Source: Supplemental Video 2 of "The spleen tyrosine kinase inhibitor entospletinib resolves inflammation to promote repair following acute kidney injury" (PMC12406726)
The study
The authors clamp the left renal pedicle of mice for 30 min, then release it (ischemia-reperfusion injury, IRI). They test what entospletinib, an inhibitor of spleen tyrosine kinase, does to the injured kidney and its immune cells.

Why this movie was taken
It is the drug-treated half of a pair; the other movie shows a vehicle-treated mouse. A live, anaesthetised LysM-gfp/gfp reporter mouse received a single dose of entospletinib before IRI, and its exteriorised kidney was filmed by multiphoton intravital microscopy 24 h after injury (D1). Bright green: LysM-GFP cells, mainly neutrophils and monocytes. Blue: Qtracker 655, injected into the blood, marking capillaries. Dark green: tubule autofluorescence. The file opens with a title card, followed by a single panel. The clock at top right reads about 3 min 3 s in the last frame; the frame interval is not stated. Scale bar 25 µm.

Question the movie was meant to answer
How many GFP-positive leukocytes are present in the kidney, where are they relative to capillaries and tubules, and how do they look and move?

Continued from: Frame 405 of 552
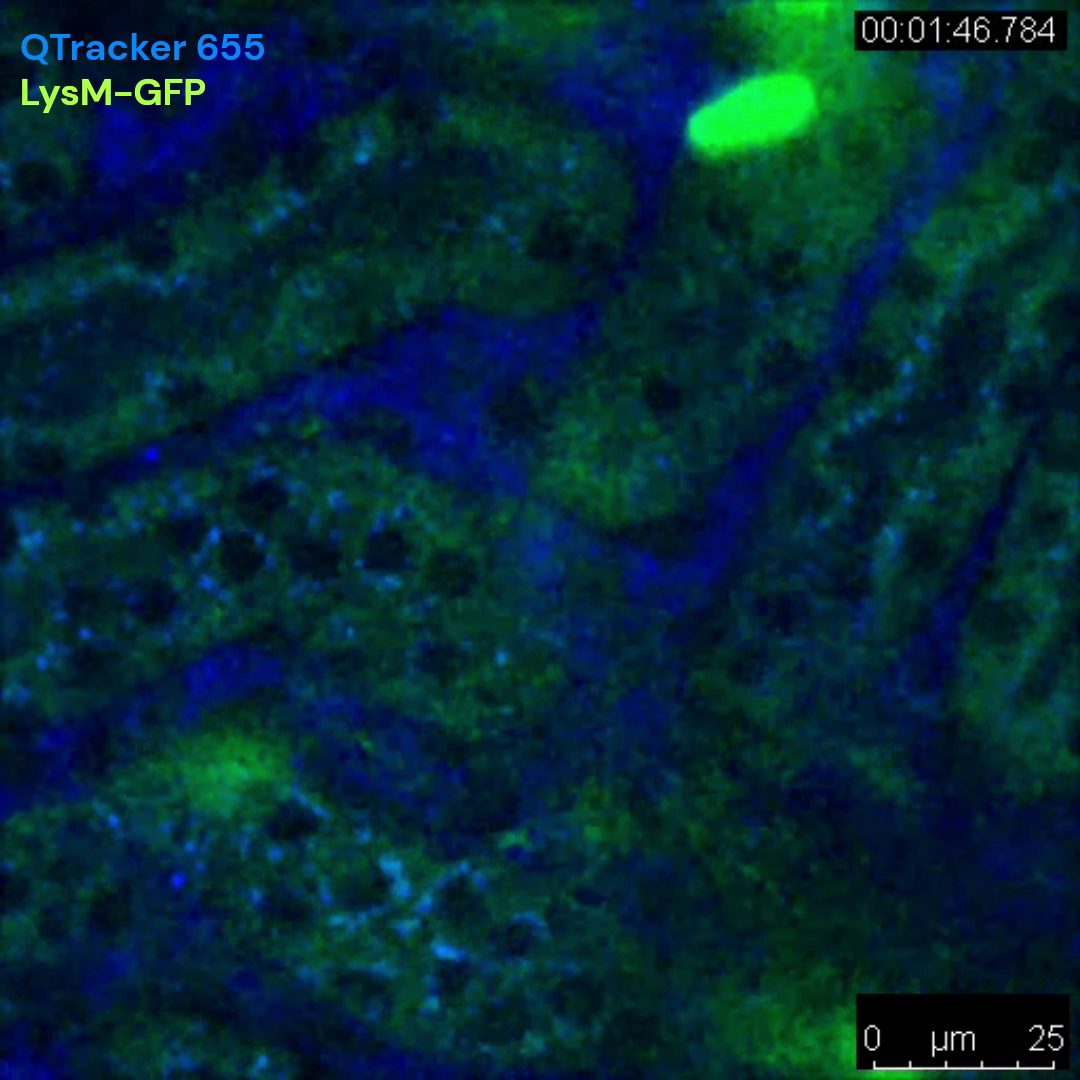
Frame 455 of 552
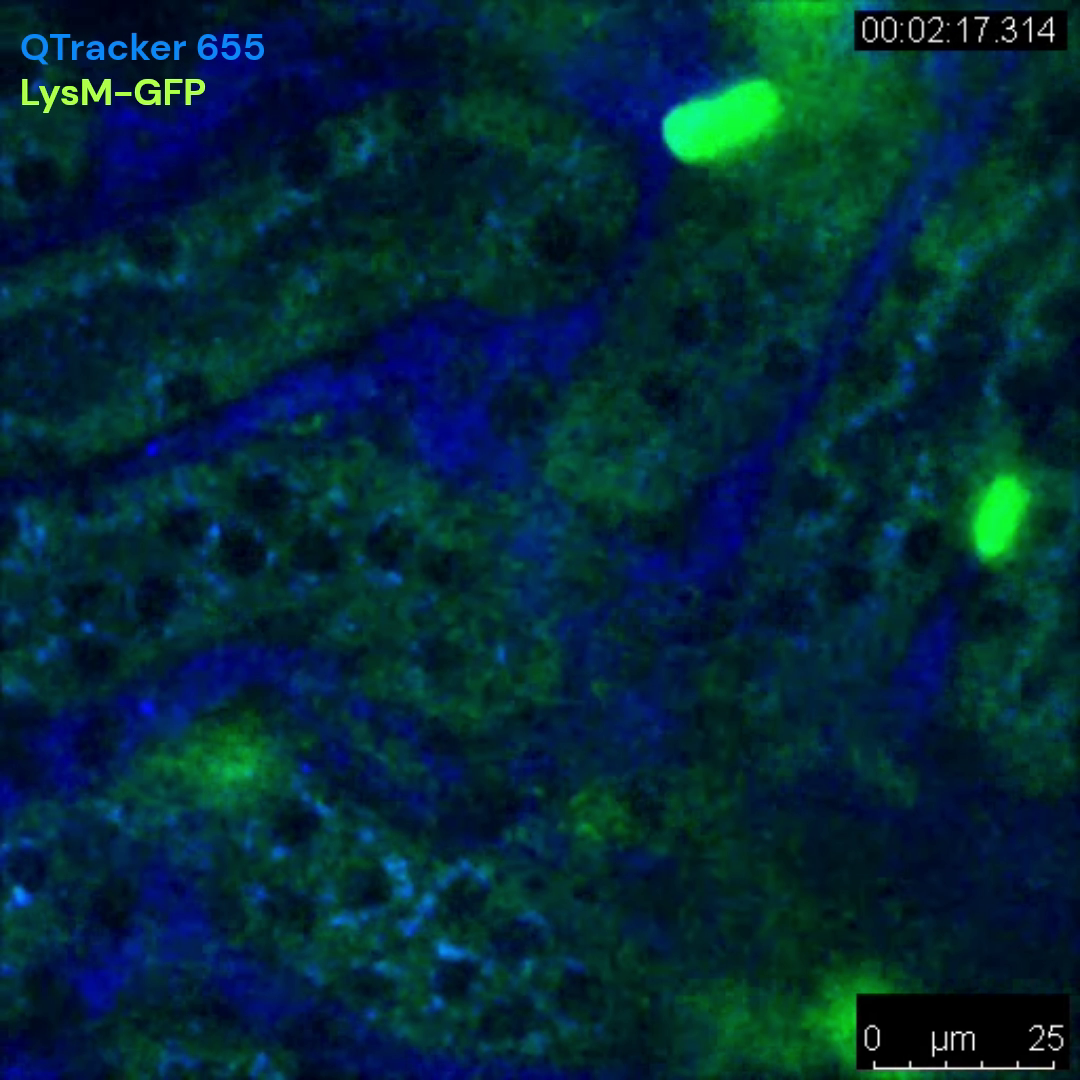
A second LysM-GFP leukocyte now occupies a peritubular capillary, the first clear newcomer to this plane. It was absent 15 s earlier, when that narrow Qtracker-filled lumen was visible there. The cell is about 11 by 6 µm and aligned with the vessel, so it is probably intravascular, squeezed into a rod by the tight lumen. Crawling at the first cell's pace could not bring it along the visible segment in 15 s, so blood flow probably delivered it, although entry from another depth is possible. Its compact outline suggests it is slow or stopped, but retention needs later frames. Qtracker has faded on one side of it. Plugging is possible, but this lumen also lost its Qtracker signal at about 1 min 31 s with no cell present, so a focal change may suffice.

The first cell speeds up, advancing about 5 µm against nearly still tubule nuclei in 30 s, close to 10 µm/min, with its rear gaining on its front. Qtracker signal now appears over its leading quarter but not over its rear, although both ends are GFP-bright. Its front therefore probably overlies or has entered the wide capillary lumen, while its rear still lies outside the labelled plasma in this plane.

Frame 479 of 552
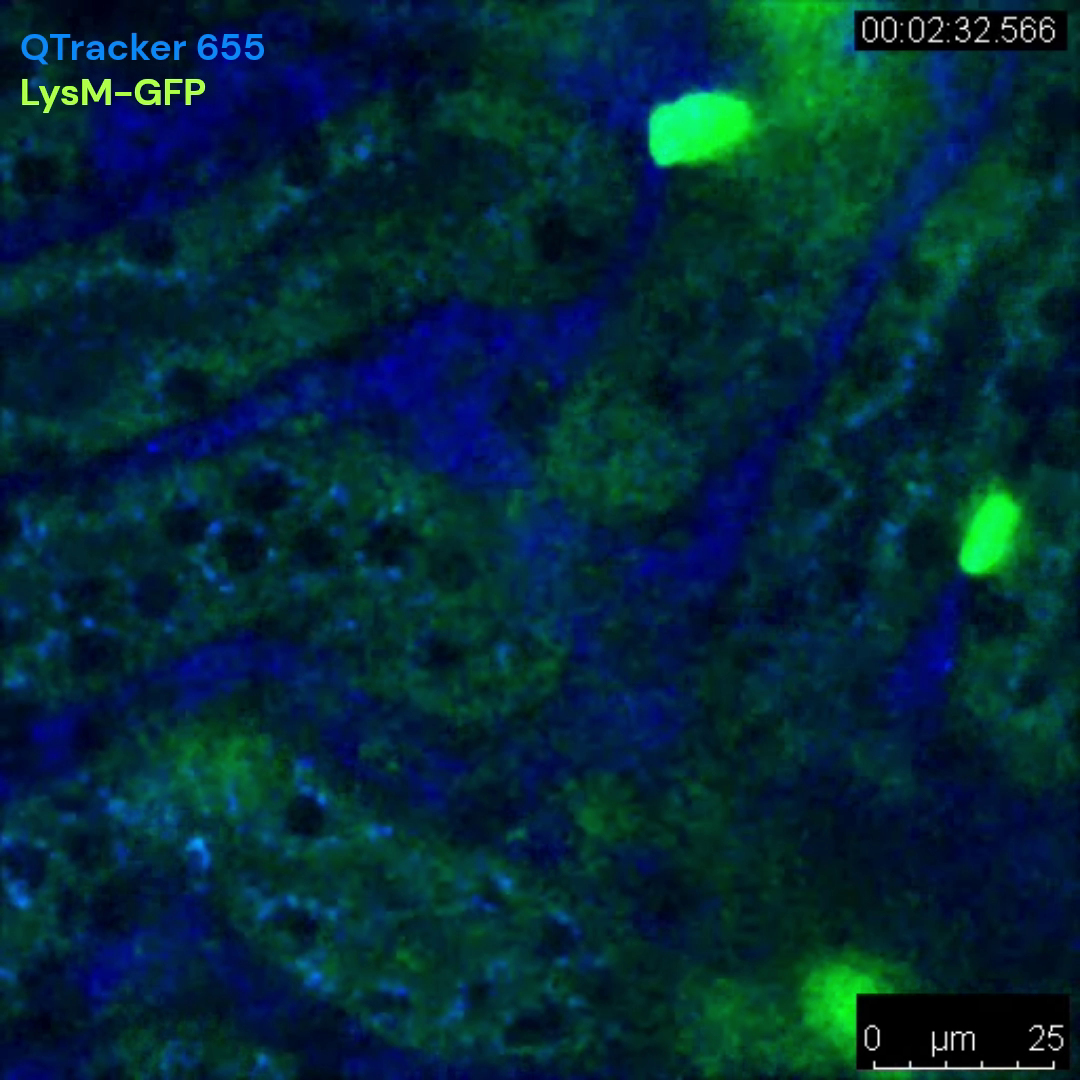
The second LysM-GFP leukocyte has stayed in its peritubular capillary, so it is held or slowed there. Over 15 s it advances about 3 µm along the vessel axis while neighbouring tubule nuclei barely move. That is near 12 µm/min, far below normal capillary flow speeds, and fits intravascular crawling, or a tightly fitting cell inched along by pressure. Qtracker now reaches its leading tip, but little is seen behind it. The cell may fill the lumen, but the Qtracker signal here also comes and goes without a cell, so plugging is unproven.

The first cell also advances about 3 µm, its rear moving roughly 4 µm and its front only about 2 µm. It shortens to about 14 µm, and its blunt front forms a corner at the mouth of the narrow Qtracker-filled branch. More of its body now overlies Qtracker-labelled lumen, with only the rear still clear of it, as if it were moving out of a side position into the vessel. Both resolved cells thus appear motile despite entospletinib.

The tubule with abundant bright puncta changes abruptly to a different section, so that part of the kidney has shifted in depth. A blurred GFP body at the edge of the field brightens and becomes rounder at the same time, probably a cell brought nearer focus rather than a new arrival.

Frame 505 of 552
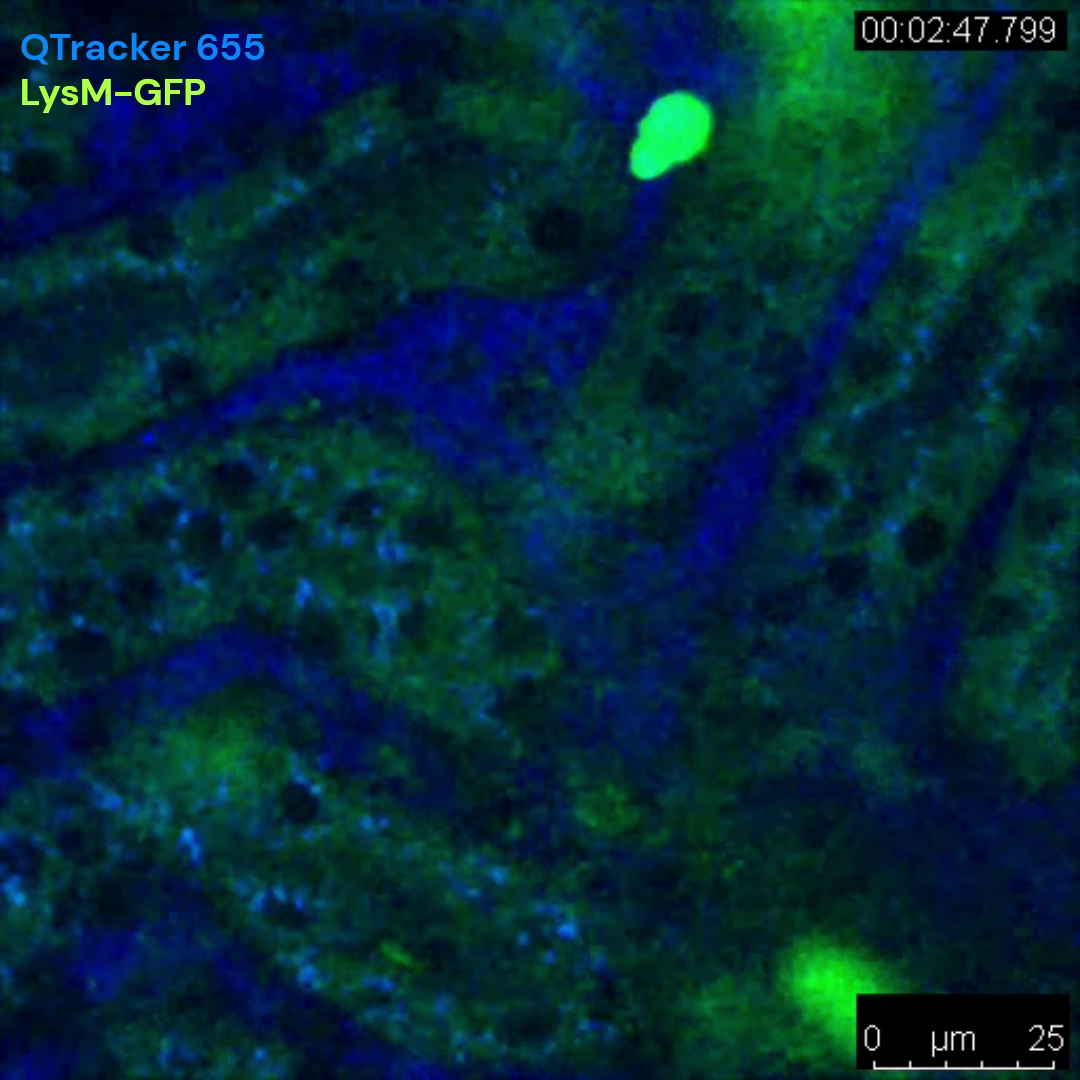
The second LysM-GFP leukocyte has left its peritubular capillary, so its stop was temporary: it stayed more than 15 s but less than about 45 s. The narrow lumen reappears beside the same tubule nucleus, containing Qtracker, though dimmer than before the cell arrived. GFP there is back to its earlier level, with none of the haze expected from a bright cell just above or below. At its earlier 12 µm/min it would have moved only 3 µm, so it was probably released and swept away by flow. The reopened lumen fits brief lodging without lasting blockage. The abrupt shift in depth now reaches further across the neighbouring tubules, but the tissue around this capillary still resembles the plane seen before the cell arrived.

The first cell turns toward the narrow Qtracker-filled branch and becomes pear-shaped, its thin front lobe meeting the branch mouth and its bulk behind. It moves about 4 µm in 15 s against an almost still nearby nucleus, with its rear advancing more than 5 µm. Nearly its whole outline now overlies Qtracker-labelled lumen, its rear included. This looks like a leukocyte that has come to lie within the vessel and is feeding itself into a tight branch, although crawling along the outer wall above or below the lumen remains possible.

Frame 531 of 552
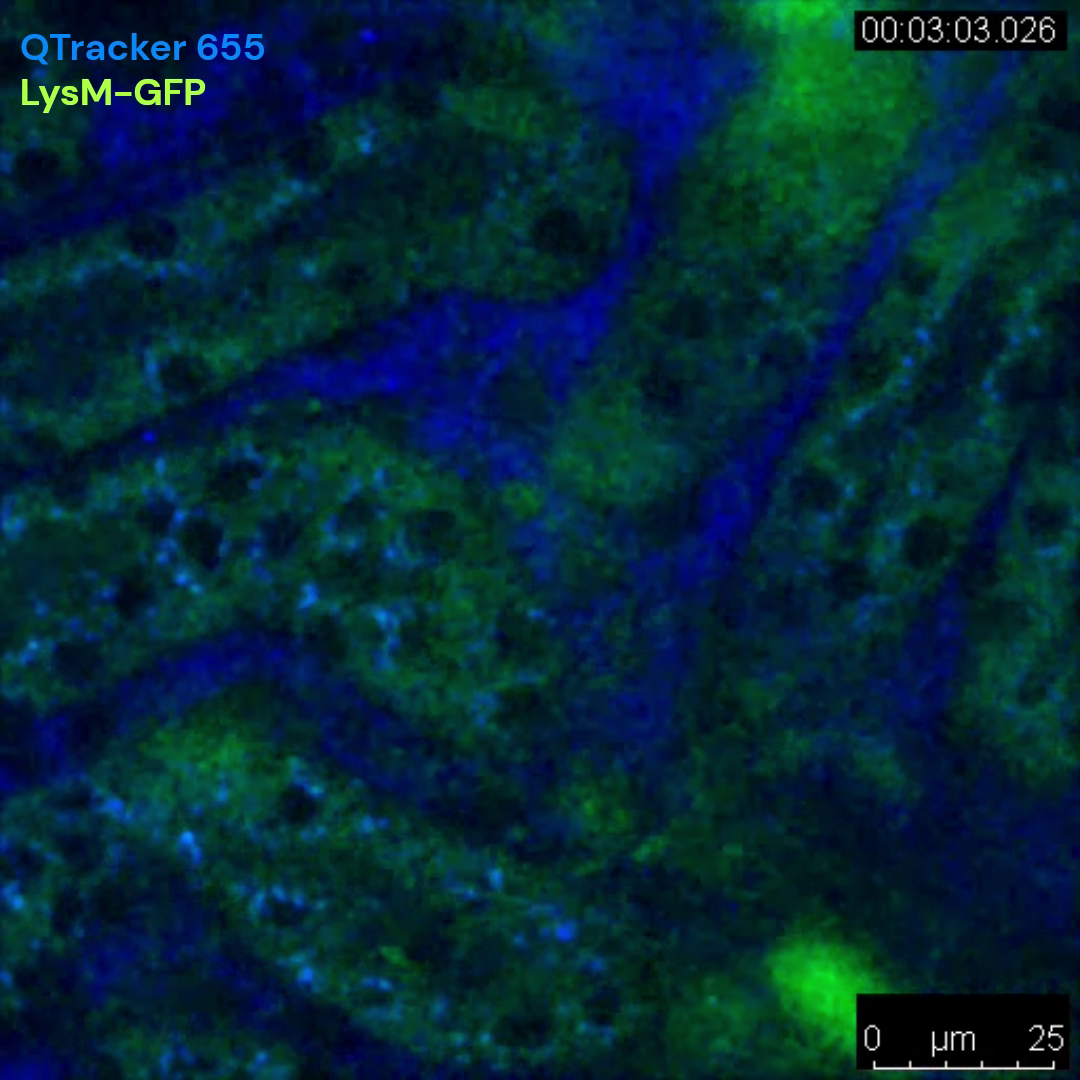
The first LysM-GFP leukocyte has left its position at the branch mouth after staying in view for more than two and a half minutes, and Qtracker now fills the space it occupied. Labelled plasma runs unbroken from the wider lumen through the narrow branch to the junction below. The surrounding tissue keeps the same plane, and no out-of-focus GFP remains where the cell sat, so a small change of depth is an unlikely explanation. At its earlier pace of up to 16 µm/min it would have gone only about 4 µm. It therefore probably squeezed through or detached and was carried off by flow, which favours an intravascular cell over one crawling outside the wall, although the exit itself falls between scans.

Neither resolved cell left a lasting blockage here. A bright GFP body at the edge of the field and several diffuse patches persist, probably other myeloid cells near or out of focus. In inflamed cremaster venules, leukocytes lacking Syk attach at first but do not sustain adhesion [PMC2217554], and these brief stays resemble that. Attributing them to entospletinib needs more fields and mice, because flow, chemokine and injury could also differ.

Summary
Peritubular capillaries bring myeloid cells past oxygen-hungry tubules. In other ischemia-reperfusion studies, leukocytes that stay in these vessels can obstruct flow and damage tissue. Here, about 24 h after injury, Qtracker fills the capillaries and tubule nuclei stay recognisable, but perfusion rate and tubular function are not measured.

One LysM-GFP cell is sharply resolved from the start. It is almost still for 15 s, then moves toward a neighbouring capillary at uneven speed, covering roughly 16 µm between 30 s and 2 min 33 s (about 8 µm/min on average). Qtracker signal spreads over its outline from front to rear as it arrives. It shortens, becomes pear-shaped at a narrow branch by about 2 min 48 s, and is gone by 3 min 3 s, leaving a Qtracker-filled channel.

A second cell appears in a narrow capillary by about 2 min 17 s, creeps about 3 µm along it, and is gone by about 2 min 48 s. Neither departure leaves out-of-focus GFP, so release into flow is the likelier explanation, although neither exit is caught.

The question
The movie shows few cells, with brief stays. At most two GFP-positive leukocytes are sharp at once (frames 455 and 479), and both are gone at the end (frame 531). Two or three blurred GFP bodies are probably further cells; one at the edge brightens as the tissue shifts in depth and is still bright at the end, so the total is uncertain. In the vehicle movie, a field of the same size holds 13-15 bright GFP bodies. They cover about 6% of it rather than under 1%, and many sites stay occupied for the whole 4 min, so vehicle leukocytes are more numerous and more persistent. The authors' legends likewise describe adherent, crawling cells with vehicle and few, transient cells returning to circulation with entospletinib.

The second cell is probably intravascular, being rod-shaped and aligned with its capillary. The first begins beside the labelled lumen, in the interstitium or a side vessel lacking visible plasma, and overlies the lumen by frame 505. No crossing of a wall is resolved and no cell enters a tubule. The contrast fits weaker retention under SYK inhibition, but one field per treatment cannot separate a direct effect on leukocytes from milder injury.

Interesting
1. The first leukocyte moves from beside the lumen to over it, reshapes at a branch and disappears. It may have crawled out of a side capillary, or re-entered blood from the interstitium, retaining motility despite SYK inhibition. Confidence is moderate for crawling and for reaching the lumen, low for the route. Fast z-stacks with an endothelial label would decide the route, and Mac-1 or LFA-1 blockade would separate adhesion-dependent crawling from passive squeezing.

2. Both leukocytes stay only temporarily, the second for more than 15 but less than about 45 s. Leukocytes lacking Syk attach but do not sustain adhesion in cremaster venules [PMC2217554], so SYK inhibition might shorten stays here too. Plugging is doubtful, because Qtracker in the second cell's capillary also fades without a cell, and neutrophils near tubules did not obstruct flow in cisplatin injury [PMC12128961]. Confidence is high for temporary residence, low for its cause. Dwell times and red-cell velocity across many fields, in drug and vehicle mice, would test it.

3. Tubule cells contain bright puncta that share the Qtracker channel, some in rows; fewer are seen in the vehicle field. They could be autofluorescent lysosomes or, less likely, internalised Qtracker if injury alters filtration or uptake. Confidence is high for the puncta, low for their identity. Imaging before Qtracker injection, with spectral separation and LAMP1 staining, would distinguish these.

